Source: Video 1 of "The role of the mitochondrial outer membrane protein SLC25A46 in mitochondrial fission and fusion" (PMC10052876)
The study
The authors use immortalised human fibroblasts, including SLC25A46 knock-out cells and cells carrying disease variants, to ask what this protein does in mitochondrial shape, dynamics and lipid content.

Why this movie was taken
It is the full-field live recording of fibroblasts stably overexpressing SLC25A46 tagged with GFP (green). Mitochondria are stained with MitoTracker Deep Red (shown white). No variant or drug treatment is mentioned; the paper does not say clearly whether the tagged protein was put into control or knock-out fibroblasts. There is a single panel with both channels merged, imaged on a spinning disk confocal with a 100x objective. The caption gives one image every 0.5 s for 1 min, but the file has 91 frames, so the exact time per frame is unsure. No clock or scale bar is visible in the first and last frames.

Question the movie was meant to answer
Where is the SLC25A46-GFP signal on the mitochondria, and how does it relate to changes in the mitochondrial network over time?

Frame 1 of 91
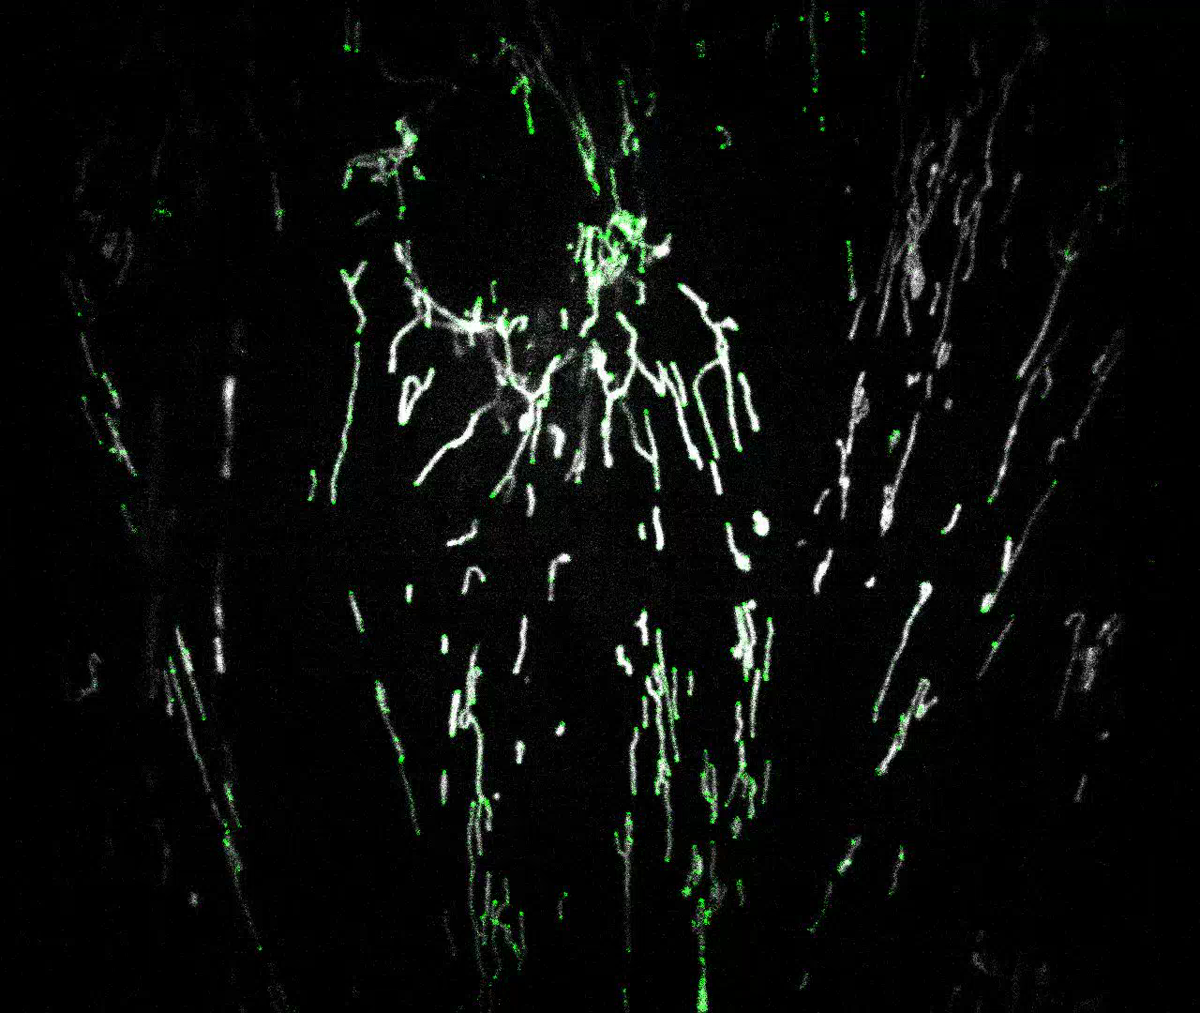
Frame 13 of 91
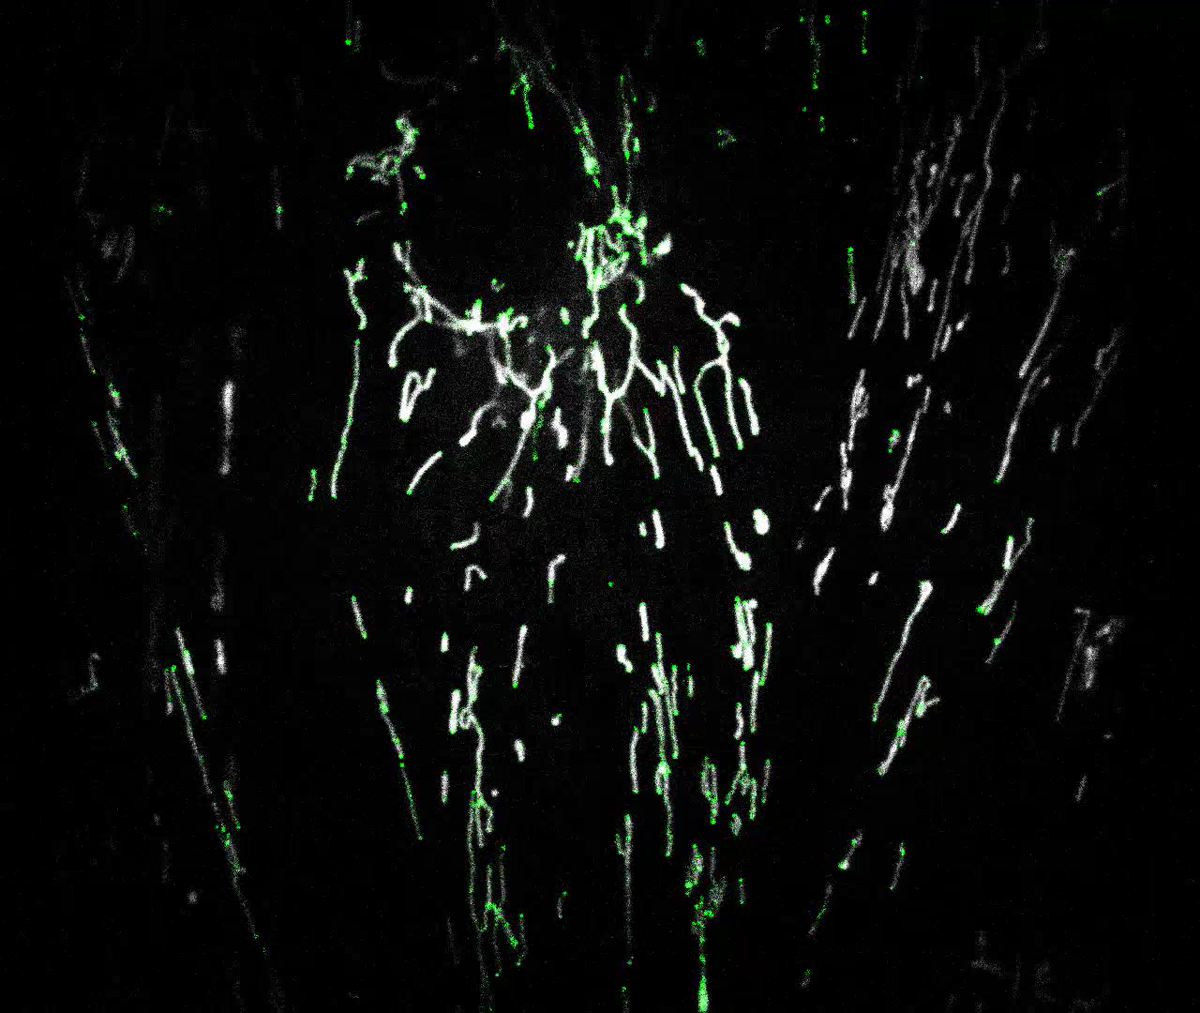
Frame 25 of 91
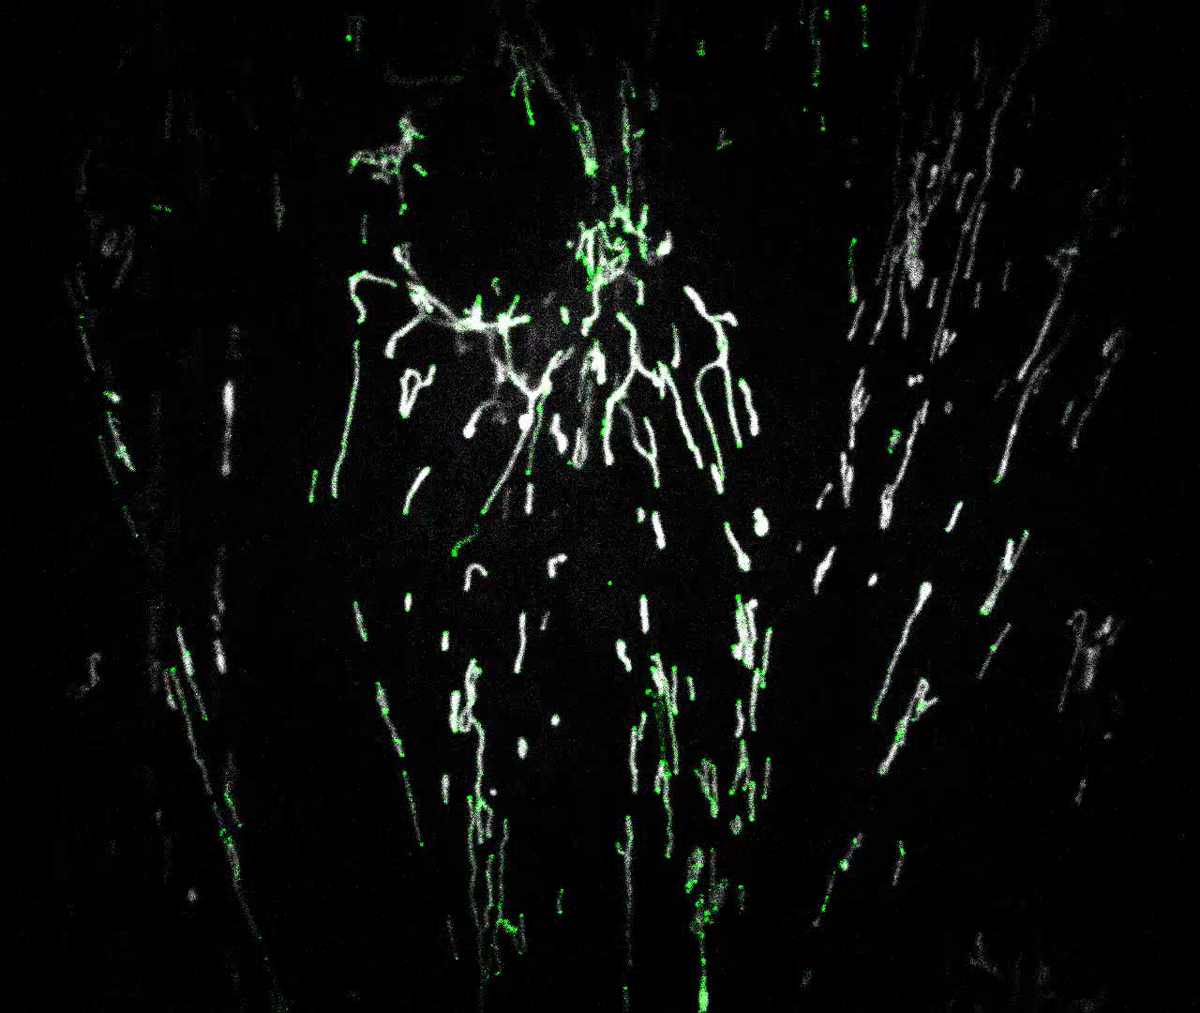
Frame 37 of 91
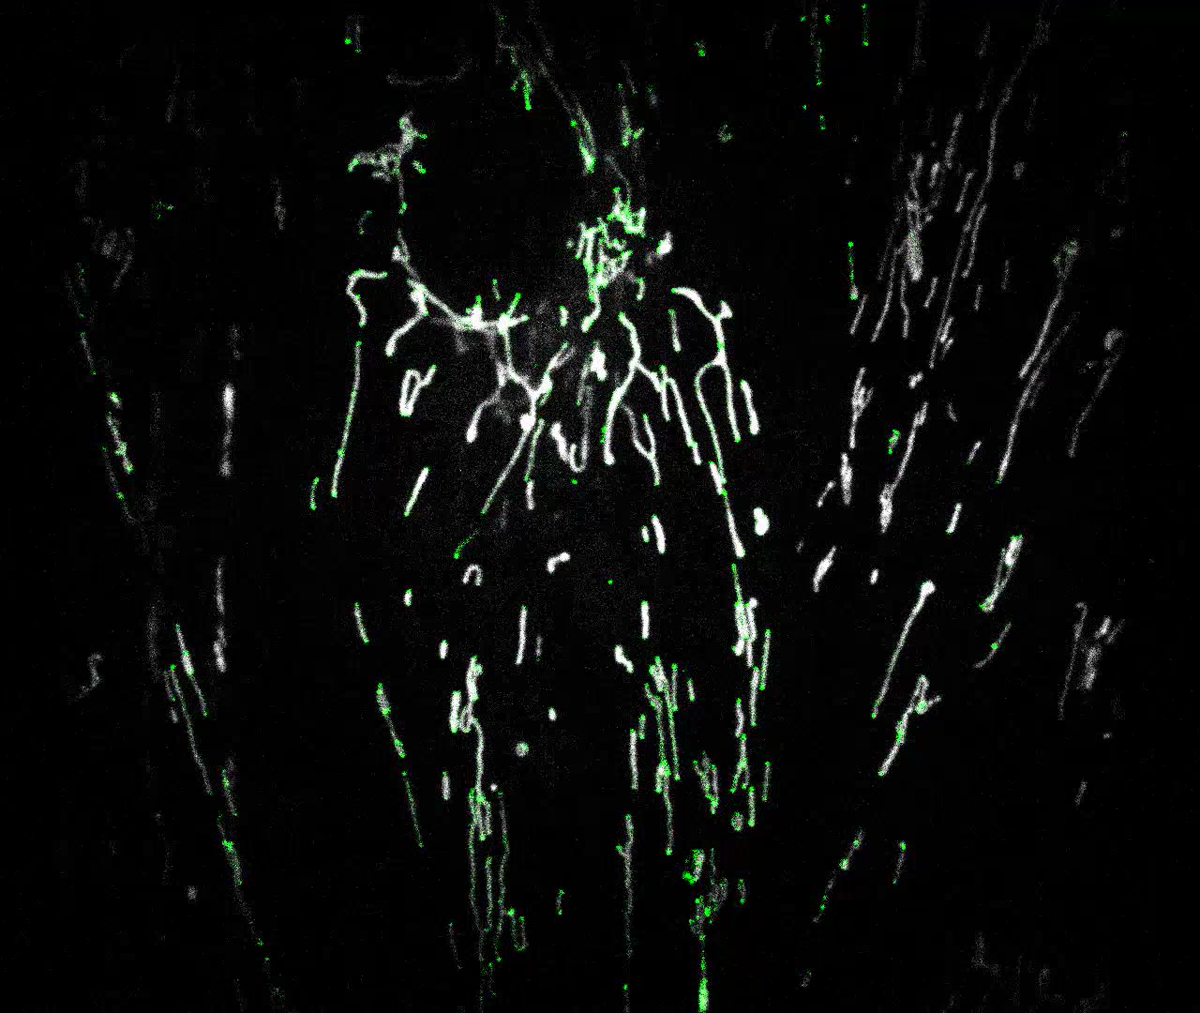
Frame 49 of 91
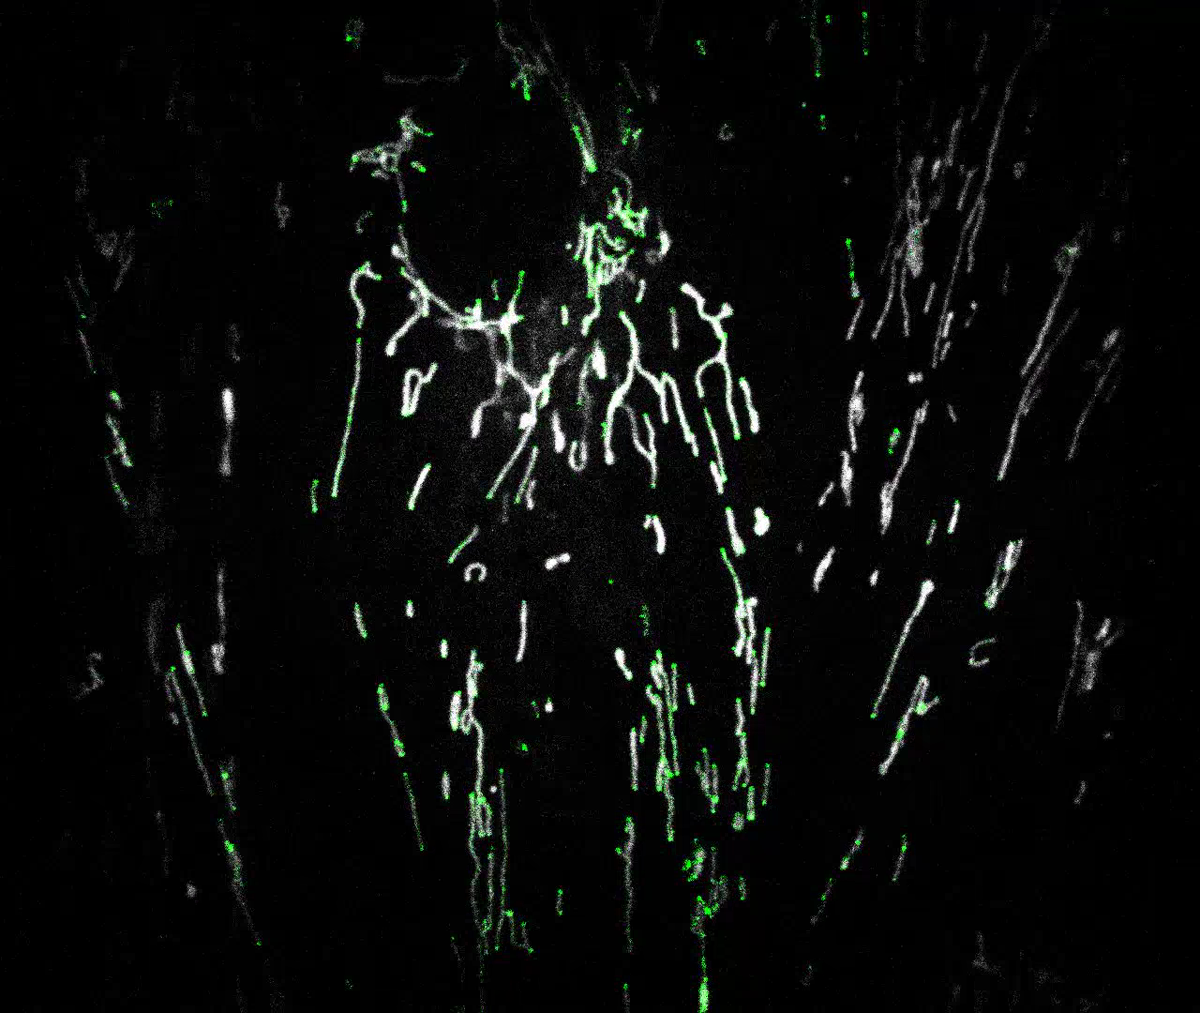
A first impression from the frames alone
SLC25A46-GFP foci may mark boundaries between differently stained inner-membrane compartments before any physical cut. Seen: the hooked rod has a bright part and a dimmer end well before it divides, with GFP at the bright-dim boundary and a break around frame 14. At the network edge a GFP focus already sits where a sharp dye boundary later appears, and it remains there to frame 91 without visible separation. Inference: some foci may sit at inner-membrane partitions or cristae-organising sites rather than being scission machinery; this would explain why many foci never divide. Established: SLC25A46 has been linked to MICOS and OPA1 in other work. Foci are common, so coincidence is a real alternative.

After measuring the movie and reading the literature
Dye-loss events stop at two SLC25A46-GFP spots
In one cell, two neighbouring stretches of what looks like one branched mitochondrion lose their dye one after the other, and both losses stop at SLC25A46-GFP spots, but most such spots do not separate differently stained regions and these two may simply be ordinary junctions between mitochondria.

The decisive tests, matrix diffusion across the spots, an outer-membrane marker and a calibrated potential dye, cannot be run on this file. What follows rests on one cell and two dye-loss events on one branched structure.

Mitochondria that look like one branched tube can be several electrical units. The first reader proposed that SLC25A46-GFP spots sit at the walls between such units before any cut. I checked both sites and then spots in general.

The hooked rod is as described: bright above, dim below for 13 frames, a GFP spot on the step, and a break there from frame 14.

The network edge holds more than was described. The lower Y-shaped branch loses its dye within about five frames from frame 66, while everything above GFP spot 1 stays bright. About ten frames later the segment above and its upper-left arm lose theirs, and a bulb beyond spot 2 is spared to the end. Each compartment falls almost together. Haze rises around the branches, GFP remains and neighbours are steady. That fits release on loss of membrane potential, which is inferred.

Several measurements weaken the proposed meaning. At spot 1 the dye dips from frame 27 and the two ends later seem to lie side by side, so they may be two touching mitochondria. Other measurements point the other way: no GFP gap is resolved there after the collapse, and the neck at spot 2 shows only a mild dip beforehand. The spot 2 focus itself is only weakly visible until the dye goes. The paper finds foci at about 80% of tips and branch points, so two of two is no surprise.

Most spots do not mark a step. Of 257 detections in 99 clusters, 9.3% had a two-fold dye difference against about 4.8% at matched positions. The excess is small (1.8 to 12.6 points), and the merged display hides spots on bright tubules.

The other two movies are crops of this field. Passages and figures examined report foci at fusion and fission sites and near OPA1 and DRP1, but no dye collapse or boundary.

Depolarisation confined within a mitochondrion is published; the nearest paper is PMC6856616 (see also). What I did not find in print is SLC25A46 at such a boundary. Light damage is a possible trigger, untested here. The result is a lead for photobleaching across foci with separate unclipped channels, not evidence that SLC25A46 builds partitions.

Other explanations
1) Foci organise an inner-membrane partition inside one continuous outer membrane (first reader). For: GFP thread unbroken at spot 1 after collapse and only a mild dip at spot 2 before it; SLC25A46 co-precipitates with OPA1 and MIC25. Against: about 91% of non-tip foci lack a two-fold step; spot 1 dips and its ends seem to overlap before the collapse; weaker foci lie inside the collapsed leg and arm, though masked at the moment of collapse. About 0.13.
2) Coincidence. If boundaries are tips or branches and about 80% of these carry GFP, two of two is expected with probability about 0.64. About 0.5; overlaps with the best explanation.
3) Merge clipping shows foci only on dim parts. Real bias, may cause part of the weak enrichment (about 0.3), cannot create staged dye loss (<0.05).
4) Focus drift, bleaching or spliced frames. Against: GFP and neighbours stay, haze rises, frame differences uniform. <0.05.
5) Overlapping tubules faking dye steps: probable for some census steps, which were not inspected one by one; unlikely for the hook, which divides there.

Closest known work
Nearest: PMC6856616 (opened): within one mitochondrion some cristae or a tip stay polarised while neighbours depolarise; heterogeneity needs MICOS and OPA1. Same: collapse stops at an internal boundary. Differs: crista scale, no SLC25A46.
PMC3981180 (opened): potential drops with pH flashes spread along connected mitochondria, need OPA1 and extend beyond paGFP matrix compartments. Same: visually continuous tubules can be several compartments. Differs: mostly transient, no SLC25A46.
PMC5472732 (opened): inner-compartment constriction with depolarisation, independent of the outer membrane, before division. Differs: neurons, repetitive and transient, no SLC25A46.
PMC5009808 (opened): SLC25A46 interacts with MICOS, OPA1, MFN2; no dye boundaries in passages read.
PMC11853634 (opened): red mitochondrial dyes cause light damage in fibroblasts.
PMC11459905, PMC12273626 (abstracts only): SLC25A46 in fusion.
Left as new: only the position of SLC25A46-GFP at two such boundaries in one cell.

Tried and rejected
A whole-movie search for sudden dye loss gave 76 candidates; of six inspected, three looked like separate mitochondria losing dye whole and three were movement or fission. The remaining small candidates were not inspected, so '2 of 2' covers only losses found. Videos 2 and 3 as repeats: rejected, same field. Full unmixing of GFP from dye: not possible in the clipped merge. Whether weak foci inside the leg failed as barriers: limited by masking. A pre-existing gap at spot 2: looked for, only a mild dip found. A GFP gap at spot 1 after collapse: looked for, not found. Seconds per frame could not be set.

